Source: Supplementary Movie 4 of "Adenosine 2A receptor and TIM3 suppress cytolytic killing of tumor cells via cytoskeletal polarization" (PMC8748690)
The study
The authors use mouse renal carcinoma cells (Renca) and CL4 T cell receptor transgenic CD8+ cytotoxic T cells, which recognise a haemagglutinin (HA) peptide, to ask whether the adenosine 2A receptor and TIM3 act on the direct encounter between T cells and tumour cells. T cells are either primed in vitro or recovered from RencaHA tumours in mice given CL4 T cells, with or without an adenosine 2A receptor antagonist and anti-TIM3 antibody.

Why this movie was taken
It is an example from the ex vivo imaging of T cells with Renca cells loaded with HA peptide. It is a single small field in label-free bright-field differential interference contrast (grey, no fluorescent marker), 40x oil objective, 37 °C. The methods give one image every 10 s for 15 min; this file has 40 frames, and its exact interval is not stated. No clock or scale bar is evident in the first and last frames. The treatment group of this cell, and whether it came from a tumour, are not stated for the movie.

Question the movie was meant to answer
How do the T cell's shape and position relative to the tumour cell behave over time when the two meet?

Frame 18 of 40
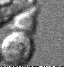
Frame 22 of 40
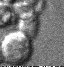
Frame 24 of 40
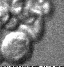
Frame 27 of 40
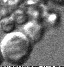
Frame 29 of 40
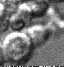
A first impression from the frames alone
Translocation is concentrated in one episode that coincides with crowding from behind. Seen: the T cell stays near one pole until about frame 18, moves round the target mainly between about frames 19 and 29, then stays near the flank. Other cells arrive behind it in the same interval, and it moves to the side away from them. Inference: translocation, read as a sign of poor synapse maintenance, may here be partly pushed or steered by neighbours. Active crawling and rolling of the pair remain alternatives.

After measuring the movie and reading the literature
Killer T cell slides as neighbours crowd in
In one filmed pair, a killer T cell moved about 50 degrees round a tumour cell in a single episode while other cells gathered behind it; whether it was pushed, pulled by its tail or crawled by itself was not tested.

What could not be tested comes first. One couple cannot separate pushing, pulling and crawling, and the comparison that would do so, crowded against isolated couples of one treatment, is not possible with four single-couple movies.

What is seen is clear. The T cell couples at the upper pole of a Renca cell, stays there for about fourteen frames, goes round it in one episode and stops on the flank. Hand-read angles rise at 4.2 deg/frame in frames 18-30, against 0.7 before and -0.4 after, with the midpoint at 23.7; an automated outline gives 23.9. The tumour cell's centre is steady. The last two frames read about 53-56 deg, so a small drift back is possible.

Other cells gather behind it in the same period. One is near on the left by frames 12-15, the space above fills at frame 20, and the T cell looks indented at 22-24. It moves to the free side, and does not go back to the pole when a gap on the left opens. The first reader's observation holds, with a start perhaps slightly before frame 19.

The evidence on cause points both ways. Of two couples labelled translocation, one, in Movie 3, moves about 75 deg with no cell pressing from behind. In Movie 1, a T cell touched from above stays put, though it was also held from below early on. These show that crowding is neither required nor always enough; they do not show that it made no difference here. The tail swings right at frames 18-20, before most of the body movement, and joins a bright body at 28-29, which would suit a pull; but a neighbour lies along the tail when it swings, so a push fits too. Rolling in the plane is not supported, by a weak test.

The source paper labels this movie a translocation, and reports translocation as frequent in tumour-derived T cells and raised by an adenosine receptor agonist. I found no time course for this couple and no neighbour covariate. By my readings the displacement is near or under the one-synapse-diameter criterion. The nearest other paper opened, PMC12207883, ties the same phenotype to weak stimulus or suppression.

I judge mainly intrinsic sliding most likely (45%), with a push a real contributor at 30%. What remains is a modest point of method: record neighbour contact and tail attachment when translocation is scored.

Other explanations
1) Push or steer (30%). For: overlap, direction, indentation. Against: 1 of 1 other translocating couple moves without it, 1 couple in constant contact (Movie 1) stays, and angular steps do not follow crowding level (r 0.21, 0.02, -0.01; low power because crowding is a step). 
2) Pull by the tail (15%). For: tail tip swings from about 4 deg (mean of 14-17) to about 38 deg (mean of 18-20) before most body movement; tail continuous with a bright body in 28-29. Against: continuity is not seen in most of 20-27, a neighbour lies along the tail at 18 and could push it too, and a tail may merely follow the crawling cell; overlap in DIC can mimic attachment. 
3) In-plane rolling (under 5%). Renca texture rotation median 0 deg/frame in 18-30, cumulative +15 (lag 1) or -19 deg (lag 3) against about 50 deg of movement. Weak test: fixed DIC shading pulls the estimate to zero, and the injected-rotation control (12 of 12 recovered) rotates shading too. Rolling out of plane untested. 
4) Drift, splice or display artefact: Renca centre steady; no near-identical consecutive frames and no isolated jump within 5-40. Unlikely. Intensity declines slowly as cells enter. 
5) Chance overlap in a single couple: not excluded.

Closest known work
PMC8748690 (source, opened): same translocation phenotype, its frequency by treatment; timing and neighbours not treated. Nearest other paper opened: PMC12207883 (passages), same measures, translocation in virtually all couples with NY-ESO-1 knock-down and most couples of spheroid-suppressed CTL, with residual uropod attachment noted when a CTL detaches; attributed to weak stimulus or suppression. What is left as new: only the overlap of translocation with arriving neighbours and tail contact in one couple. PMC8410835 (opened): CTL density and serial hits; no displacement of an engaged CTL in the passages returned. PMC4011687 (opened): CTL kinematics; no pushing in passages returned. PMC5775504 (listing only): kinapse against synapse. The earlier PD-1 paper (source reference 7) was not found in the search and not read.

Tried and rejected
Rolling by polar texture registration: median zero, weak because DIC shading is fixed. Correlation of angular steps with crowding: near zero, low power. Onset order: hinge says 15.5-18.5, visible departure from baseline says 20-21; the left neighbour's step is at 15 and the top's at 20, so order cannot decide. Box occupancy: crude, includes T-cell pixels. Tail direction as a discriminator of pull from push: fails, since a neighbour lies along the tail at the swing. Literature searches on displacement by crowding and uropod tethers: no direct match in 10 searches or fewer.

